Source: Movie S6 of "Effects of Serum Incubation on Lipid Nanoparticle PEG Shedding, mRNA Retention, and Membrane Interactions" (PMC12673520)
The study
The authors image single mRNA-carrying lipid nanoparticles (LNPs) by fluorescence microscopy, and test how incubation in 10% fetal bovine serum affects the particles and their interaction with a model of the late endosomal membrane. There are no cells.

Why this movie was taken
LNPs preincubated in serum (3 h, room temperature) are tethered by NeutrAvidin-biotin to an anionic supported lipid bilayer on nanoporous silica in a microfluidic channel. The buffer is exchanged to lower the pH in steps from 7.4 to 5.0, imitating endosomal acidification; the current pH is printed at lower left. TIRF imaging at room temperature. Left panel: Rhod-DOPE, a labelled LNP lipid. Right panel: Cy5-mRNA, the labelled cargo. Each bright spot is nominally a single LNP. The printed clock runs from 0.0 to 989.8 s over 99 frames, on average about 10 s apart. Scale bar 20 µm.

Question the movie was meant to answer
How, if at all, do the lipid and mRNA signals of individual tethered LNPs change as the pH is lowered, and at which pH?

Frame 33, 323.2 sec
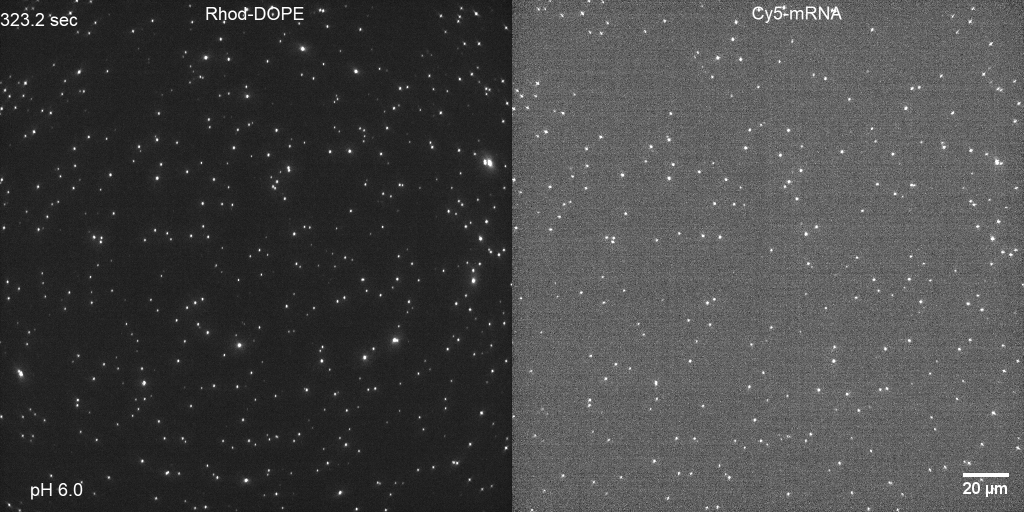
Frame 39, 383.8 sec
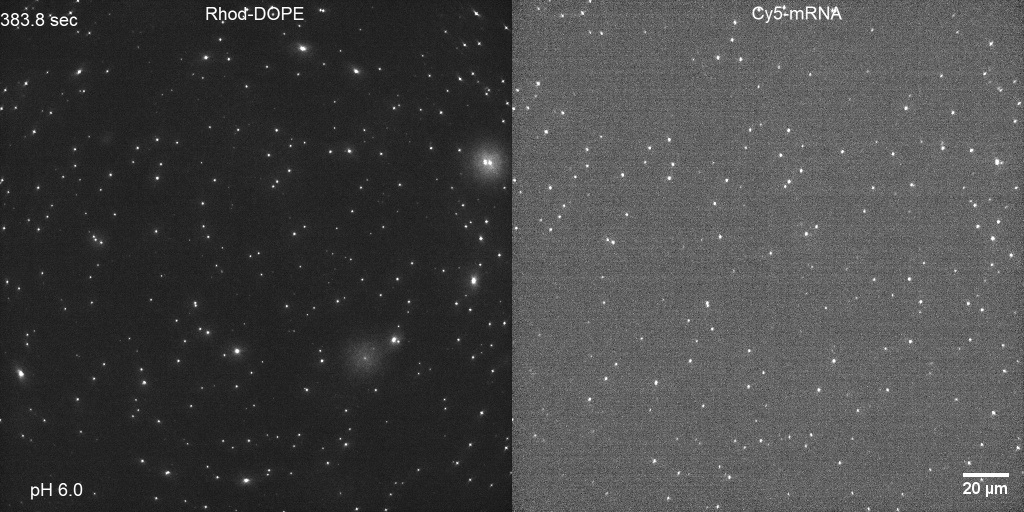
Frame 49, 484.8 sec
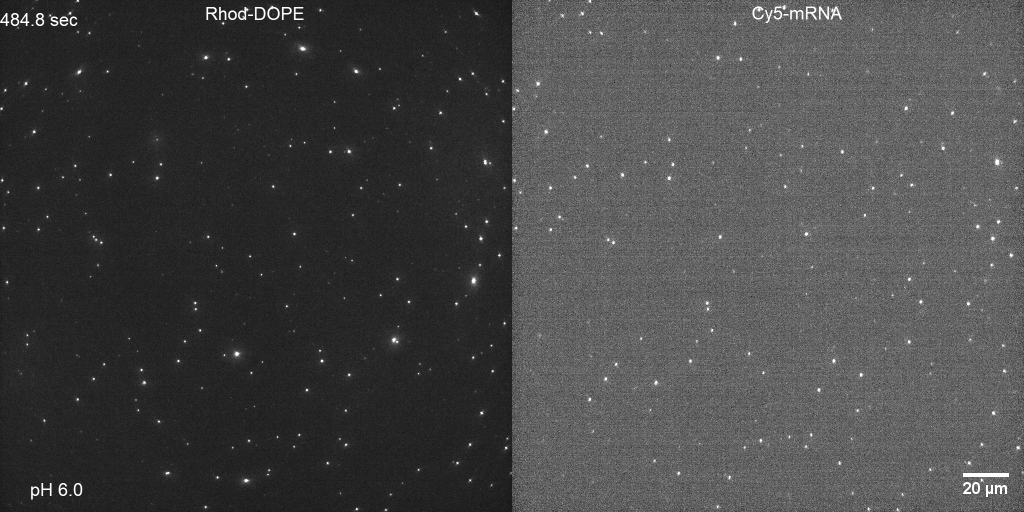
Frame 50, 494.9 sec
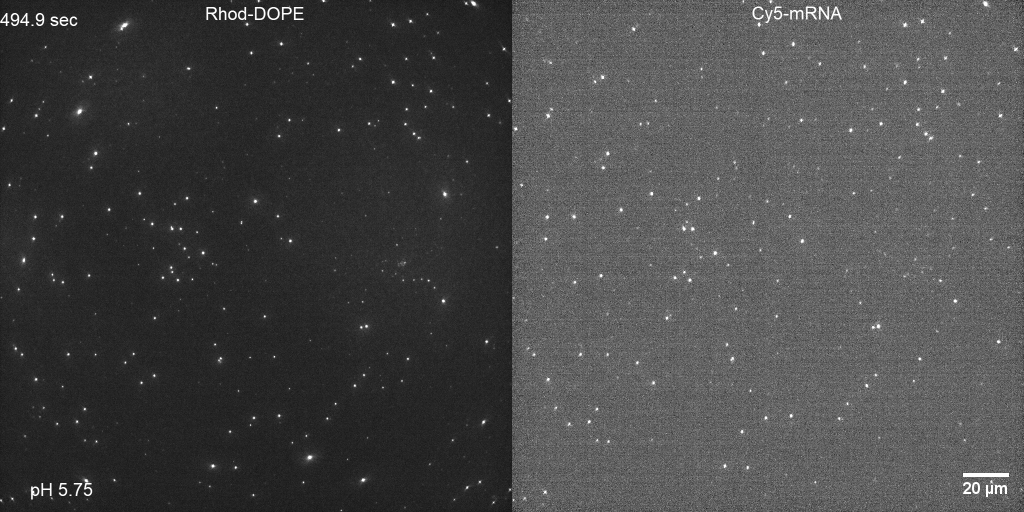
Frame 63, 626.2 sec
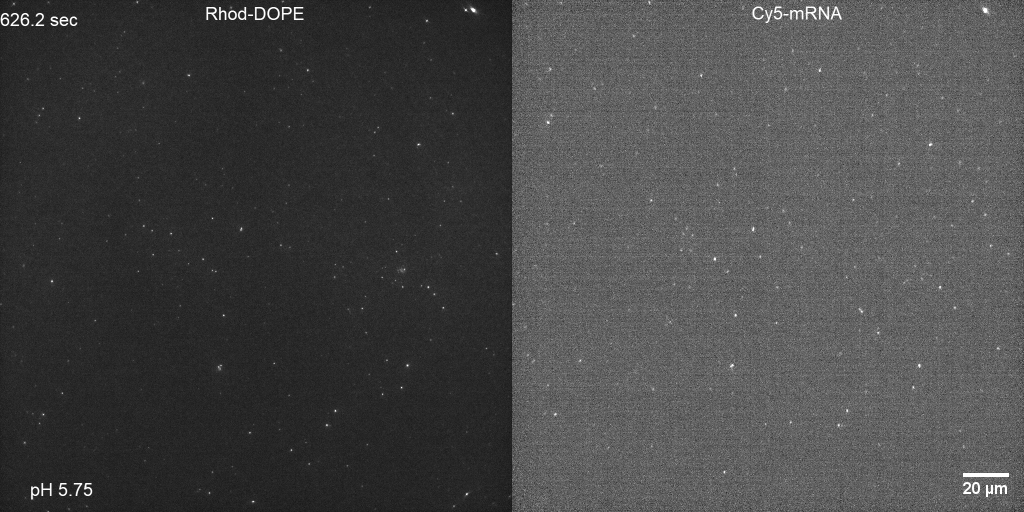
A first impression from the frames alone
LNPs that fuse later, at lower pH, appear to keep more of their mRNA. The notes report a rising share of Cy5-mRNA left after lipid loss: about a third at pH 6.0, a little under half at 5.75, essentially all in the single clear event at 5.5 (lipid lost by 818 s), and no loss beyond flicker in the large particle at 5.0 (969.6 s). Cy5 bleaching would act the other way. A possible mechanism is that stronger acid charges more of the remaining ionizable lipid, so it grips mRNA more tightly after lipid mixing. There would then be a best pH for release, and late fusion would be unproductive. The late evidence is only two events. The 5.5 event is also biased, because it could be called fusion rather than detachment only because its mRNA stayed.

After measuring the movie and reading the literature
Late-fusing particles may keep more mRNA
In a companion movie of untreated particles, 17 mRNA-carrying lipid particles that fused with a model endosome membrane at pH 5.5 or 5.0 left about half of their mRNA behind, against a quarter for 42 that fused at pH 5.75, but the serum movie where this was first noticed has only two such late events and both are odd.

First, what cannot be run: fresh particles were not jumped directly to each pH, pH was not raised after fusion, and each pH has one field per movie. Cause is therefore untested. What came out against the idea: in the serum movie, 182 of 184 scored events lie at pH 6.0 and 5.75 and show no overall difference (0.34 vs 0.39, p=0.46), and cloud-positive events show no rise between these steps in either movie.

When one of these particles fuses, its lipid spreads into the bilayer and part of its mRNA stays at the spot. The reader proposed that this part grows as fusion pH falls. I detected clear lipid losses, fitted Cy5 treating clipped pixels as lower limits (validated by simulation) and checked non-fusing neighbours, which kept 0.8-1.0 of their signal.

The two late serum events are real: lipid falls and Cy5 does not. But one keeps a third of its lipid without a clear cloud and leaves a two-lobed remnant, and the other is an aggregate. They do not carry a trend. Among isolated detected losses at pH 5.5, the only others carried almost no mRNA, so the selection worried about by the reader was not seen.

The pristine movie adds something. Residue is 0.23 at pH 5.75 (n=42), 0.49 at 5.5 (n=13) and 0.64 at 5.0 (n=4). The 5.75 to 5.5 difference has p=0.0015, and the absolute residue, far less affected by clipping, triples. It holds when lipid loss is nearly complete (38 vs 8, p=0.002) and when a cloud is required (12 vs 3, p=0.03), but weakens to p=0.066 for immobile, size-matched particles and to t=1.7 in regression. The low pH 6.0 value, 0.17, is largely mobile or detached particles: immobile ones give 0.32. None of the 17 late pristine events kept 0.9. So the seen pattern is a step below 5.75 in one pristine field series, not a graded rise.

Rivals remain: less complete emptying, a different surviving population (the paper says late fusers are brighter) and field differences. Stronger binding by charged ionizable lipid is inference.

The source paper does not plot residue by pH (Figures 4 and 5, supplement). The nearest paper, PMC11363135, reports about 30% left at the site and presumes charged MC3 holds it; only the comparison across fusion pH was not found there. Replicate, unclipped fields with direct pH jumps would decide.

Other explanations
1. Incomplete emptying or clusters. For: within a pH, mRNA residue rises with lipid residue (rho 0.58 and 0.37 in S6; 0.48 and 0.51 in S5 at 6.0 and 5.75); the S6 pH 5.5 event keeps about 0.35 of its lipid; the S6 pH 5.0 particle is an aggregate; S5 residual lipid is itself higher at 5.5 (0.13 vs 0.05). Against: S5 difference persists with residual lipid <0.15 (0.18 vs 0.47, n=33 and 8, p=0.002). Likelihood: about 0.6 as main cause for the S6 pair, about 0.2 for S5.

2. A different surviving population. For: the paper finds pristine LNPs fusing at 5.5 carry 37% more Cy5; S5 late events are brighter (A0 391 vs 268). Against brightness alone: retention falls with brightness in S6 (rho -0.40, -0.41) and is flat in S5 at 6.0 and 5.75. Structural differences are untested. Likelihood about 0.3.

3. Mobile or detached LNPs counted as fused at pH 6.0. For: losses at 7.4 and 6.5 in S5, where the paper sees little fusion, leave about 0.04; 47% of S5 pH 6.0 losses leave <0.1; immobile ones leave 0.32. This probably explains the low S5 6.0 value (about 0.8). It cannot explain 5.75 vs 5.5.

4. One-field effects (focus, local membrane, flow). PSF width does differ between fields (S5 0.93 to 0.77) and was corrected, but fields are not replicated. About 0.2.

5. Display clipping. The absolute residue, far less clipped, also rises. Below 0.1.

6. Bilayer history: earlier fusions add cationic lipid to the bilayer, which could catch mRNA. Not testable here. About 0.1.

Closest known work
Nearest, opened: PMC11363135 (same group, same assay). On fusion Cy5-mRNA drops about 70% and about 30% stays at the docking site, presumed held by charged MC3; returning to pH 7.5 after fusion at pH 4.5 mobilises more than 80% of the membrane-bound single mRNA, followed by detachment. Same: the residue, the proposed grip, and part of the proposed follow-up. Left as new: comparing the residue per event between fusion pH steps. In the passages I read this is not done; its supplement was not available to me.

PMC9798854, opened: on pH reversal about 50% of Cy5-mRNA remains, most release between pH 5.6 and 6.6; bilayer charge neutralisation limits binding. No residue by fusion pH in the passages read.

PMC12130878, opened: scattering plus fluorescence of LNP fusion on a drop from pH 7.4 to 6.0. No pH series of retained mRNA in the passages read.

PMC12673520 (source), opened: as above. PMC9264317: abstract only; LNP lipid insertion into model membranes by pH, not mRNA retention per particle.

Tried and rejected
A first detector gave about 0.94 retention at pH 5.0 in S5; traces showed several of those particles had lost Cy5 during an earlier partial lipid drop, so the baseline was too late. Corrected: about 0.6. One PSF width for all fields was replaced by per-field widths, which shrank the S5 6.0 to 5.75 gap. A first regression suggested a pH term with t about 5 in both movies; rerun without the two late S6 events it fell to t=0.9, and in S5 limited to 5.75 and 5.5 to t=1.7, so I no longer count it as support. Wait time within a step: no relation in S6 (rho -0.10, 0.19), weak positive in S5 (0.32, 0.38). S5 wait<=2 frames still shows 6.0 below 5.75 (0.11 vs 0.18, p=0.04), where mobile losses contaminate 6.0; with wait>=3 it vanishes (0.32 vs 0.23, p=0.89). Tests are many and uncorrected for multiple comparison. A check returned nothing and was redone as a check.

